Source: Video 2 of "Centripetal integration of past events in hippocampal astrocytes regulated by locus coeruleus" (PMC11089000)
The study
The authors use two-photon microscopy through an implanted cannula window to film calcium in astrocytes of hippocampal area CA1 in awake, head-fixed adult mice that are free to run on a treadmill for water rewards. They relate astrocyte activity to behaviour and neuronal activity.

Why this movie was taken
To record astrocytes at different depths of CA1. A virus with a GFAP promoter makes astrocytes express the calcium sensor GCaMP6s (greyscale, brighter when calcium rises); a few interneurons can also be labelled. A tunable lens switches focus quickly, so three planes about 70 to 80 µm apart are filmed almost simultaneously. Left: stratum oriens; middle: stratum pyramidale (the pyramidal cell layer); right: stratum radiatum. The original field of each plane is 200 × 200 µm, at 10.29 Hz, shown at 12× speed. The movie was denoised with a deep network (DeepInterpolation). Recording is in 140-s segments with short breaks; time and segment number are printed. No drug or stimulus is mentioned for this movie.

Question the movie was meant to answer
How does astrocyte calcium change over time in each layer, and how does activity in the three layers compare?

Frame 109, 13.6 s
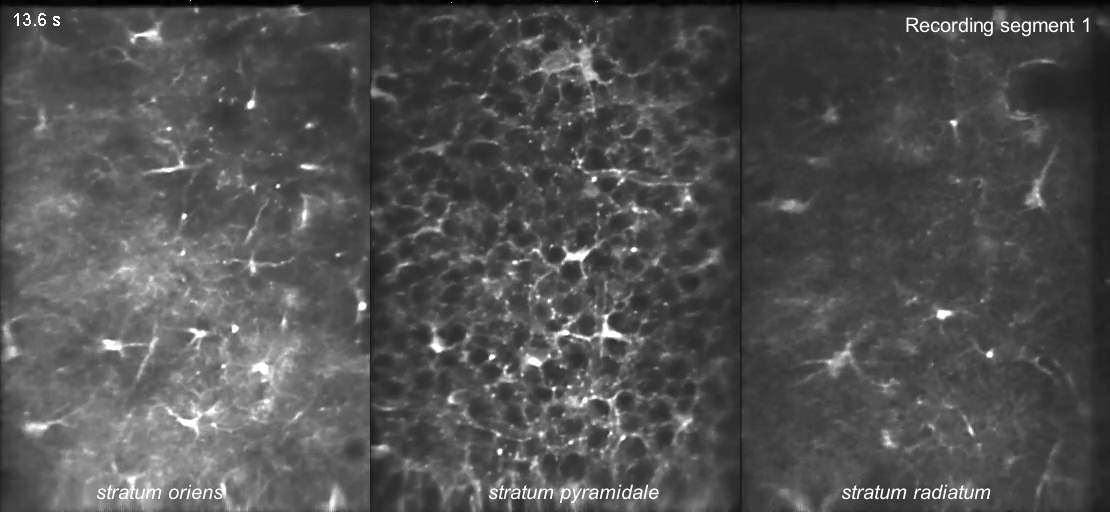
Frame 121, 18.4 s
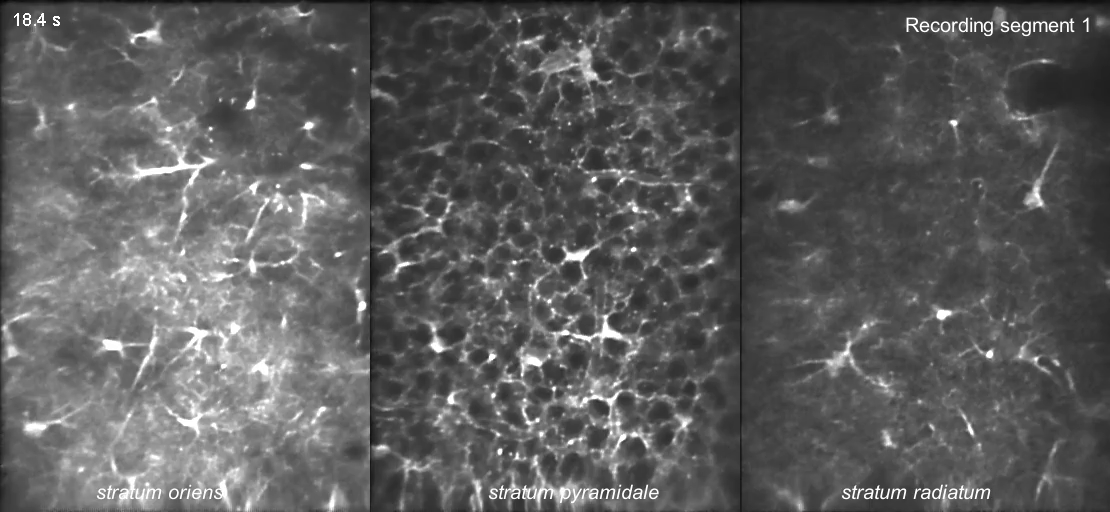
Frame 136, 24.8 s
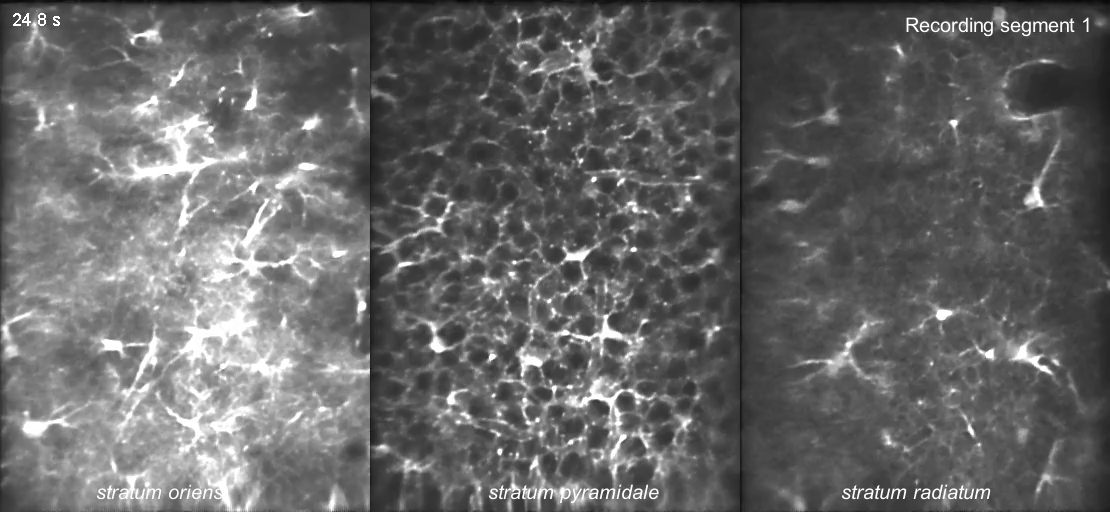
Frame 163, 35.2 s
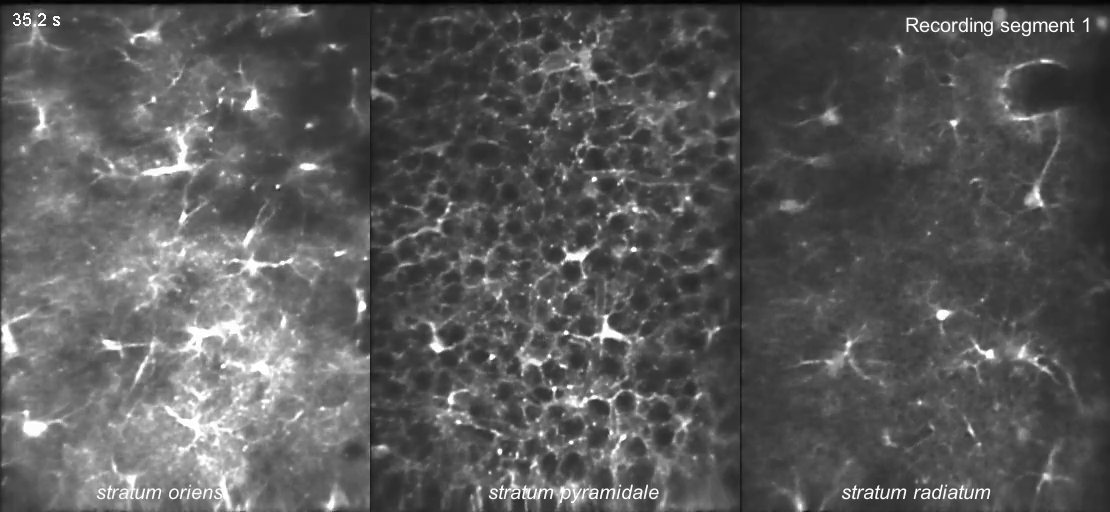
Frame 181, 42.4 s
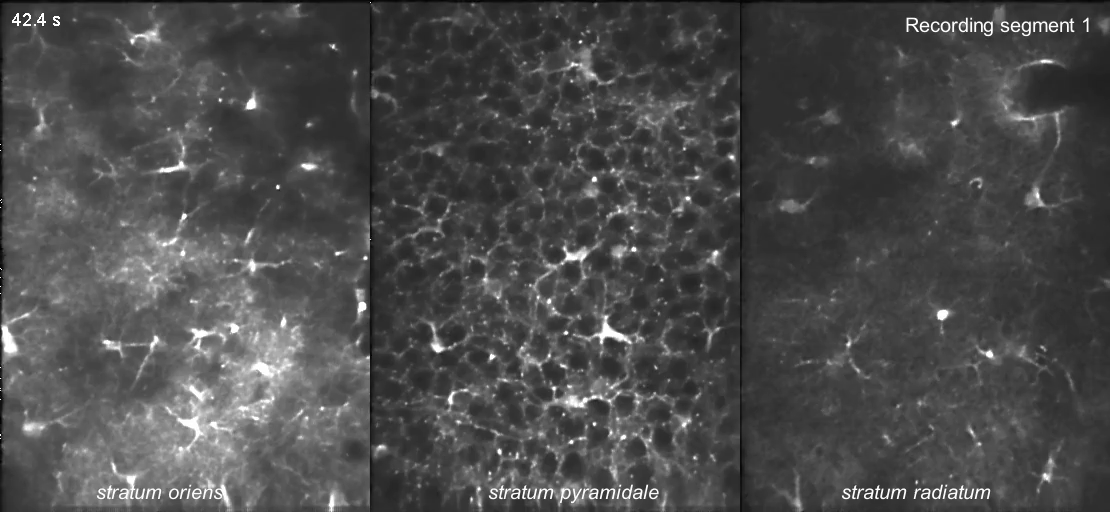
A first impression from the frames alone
Shared rises move from leaflets toward thick branches and somata, and stop short in the weaker rise. Seen: leaflet haze brightens first. Thick branches and some central regions fill a few seconds later in the stronger rises (frames 109 to 136, 487 to 517, 793 to 814). In the rise near 109 s leaflets fill clearly, but thick processes barely change (frames 340 to 370). Inference: inward spread may depend on a threshold, with each astrocyte integrating distal signals and passing them toward its soma only when drive is strong or long enough. The weak rise acts as a natural failure case. Indicator nonlinearity, a larger buffered volume in thick branches and focus shifts could produce a similar delay.

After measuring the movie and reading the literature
Astrocyte calcium reaches thick branches last
In shared calcium rises of mouse hippocampal astrocytes, fine outer processes brighten about one to two seconds before thick branches and cell bodies, as the source paper itself reports, but the weak rise said to stop short reached the thick branches too.

Astrocytes in hippocampal CA1 of an awake mouse brightened together five times in this recording. The first reader saw the fine, hazy outer processes light first, thick branches and cell bodies a few seconds later, and, in one weak rise near 109 s, the thick branches hardly at all. From this came the idea of a threshold for inward spread.

What cannot be tested here comes first. The movie has no pupil or running record, and its haze mixes many cells, so neither the drive nor travel inside one cell can be shown.

The order is real. Thick structures reach half their rise later than haze in 10 of 10 layer-rises. Resampling space leaves 9 of 10 above zero, and 7 of 10 when clipped pixels are removed; oriens then is clear in only 2 of 5. Peak times alone prove little (1 of 20 intervals). Pixels at bright centres are later than those 12 to 20 µm away in 73% of 30 oriens and 76% of 17 radiatum centres, against about half of random centres; a quarter do not follow, as the paper also notes for some somata. The picture moves less than a pixel within segments. The lag appears in four other movies covering three fields, and in raw as well as denoised data in one.

The failure case does not hold up. At 109 s everything is smaller, but thick branches rise in proportion to haze as much as in strong rises, in both layers, and peak height does not fall with delay, the paper's own test for fading. The only negative slopes, near zero, are in oriens at 295 and 354 s. Branches are visibly filling at frames 341 to 351; the frames quoted, 340 and 370, lie either side of the peak. Some branch pieces lagged, but no more than at 354 s.

Inward (centripetal) propagation is the best explanation, about 75%. Slower calcium handling in thick compartments remains possible.

None of this is new. The abstract states it; Fig. 5 and Extended Data Figs. 4 to 6 map the delays; Fig. 6 separates propagating from fading events; the text speaks of thresholding; Fig. S12 ties fading to small events; Extended Data Fig. 8 shows variation between cells; Fig. 7 reproduces the spread by stimulating the locus coeruleus. Cortical work is close. What remains is the delay in radiatum, one field of one animal, where the opened figures show only correlations.

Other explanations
(1) Buffering, volume or slower clearance in thick compartments, or indicator kinetics: would give a later rise and a later fall, as seen; not excluded, about 20% as the main cause. (2) Static indicator nonlinearity: a supralinear response would make thick structures rise later but fall earlier, whereas in most rises they fall later (plots of; reasoning is inference); about 5%. Peak-lag statistics alone do not decide this, 1 of 20 intervals excludes zero. (3) Saturation: removing saturated pixels weakens the oriens lag (interval clear in 2 of 5) but not radiatum (5 of 5); may contribute in oriens, not the main cause. (4) Denoising: the raw panel of Video 6 gives the same order, and the paper's Fig. S9 shows raw delay maps; below 5%. (5) Motion: sub-pixel in plane; axial focus shift cannot be measured. (6) All-or-none threshold with 109 s as failure: against, ratio and slope undiminished in both layers; about 10% for this rise. The paper does show failure in other, low-arousal events. (7) Reader's sampling: frames 340 and 370 straddle the thick-branch peak at about 350-351; likely reason, inference.

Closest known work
PMC11089000 (source, opened): same delay and same threshold idea, tested with pupil, locus coeruleus stimulation and prazosin; 82 astrocytes. What is left: a delay measured in radiatum. PMC11649242 (Lines 2024, opened in part): cortical astrocytes, distal before proximal, soma responds once over about 23% of the arbor is active; sensory stimulation in cortex. PMC10278990 (2023, opened in part): cortex during running, distal processes first and then soma. PMC6482266 (2019, not opened; abstract only): model of the astrocyte as a spatiotemporal integrator.

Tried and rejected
First registration script failed on a library argument, rewritten. Low (20%) crossing times at 109 and 354 s discarded because of a slow ramp before the rise. Two baselines for 109 s gave the same answer on amplitude; on timing the early baseline gave a negative unsaturated oriens value (-0.70 s), the local baseline +0.58 s (0.00 to 1.29). Branch masks from four alternative sets of rises: same answer. Earlier argument that later peaks rule out a static nonlinearity was dropped, as peak lags are not statistically firm. Slightly negative oriens slopes at 295 and 354 s are not claimed as fading, since branch masks show strong filling.

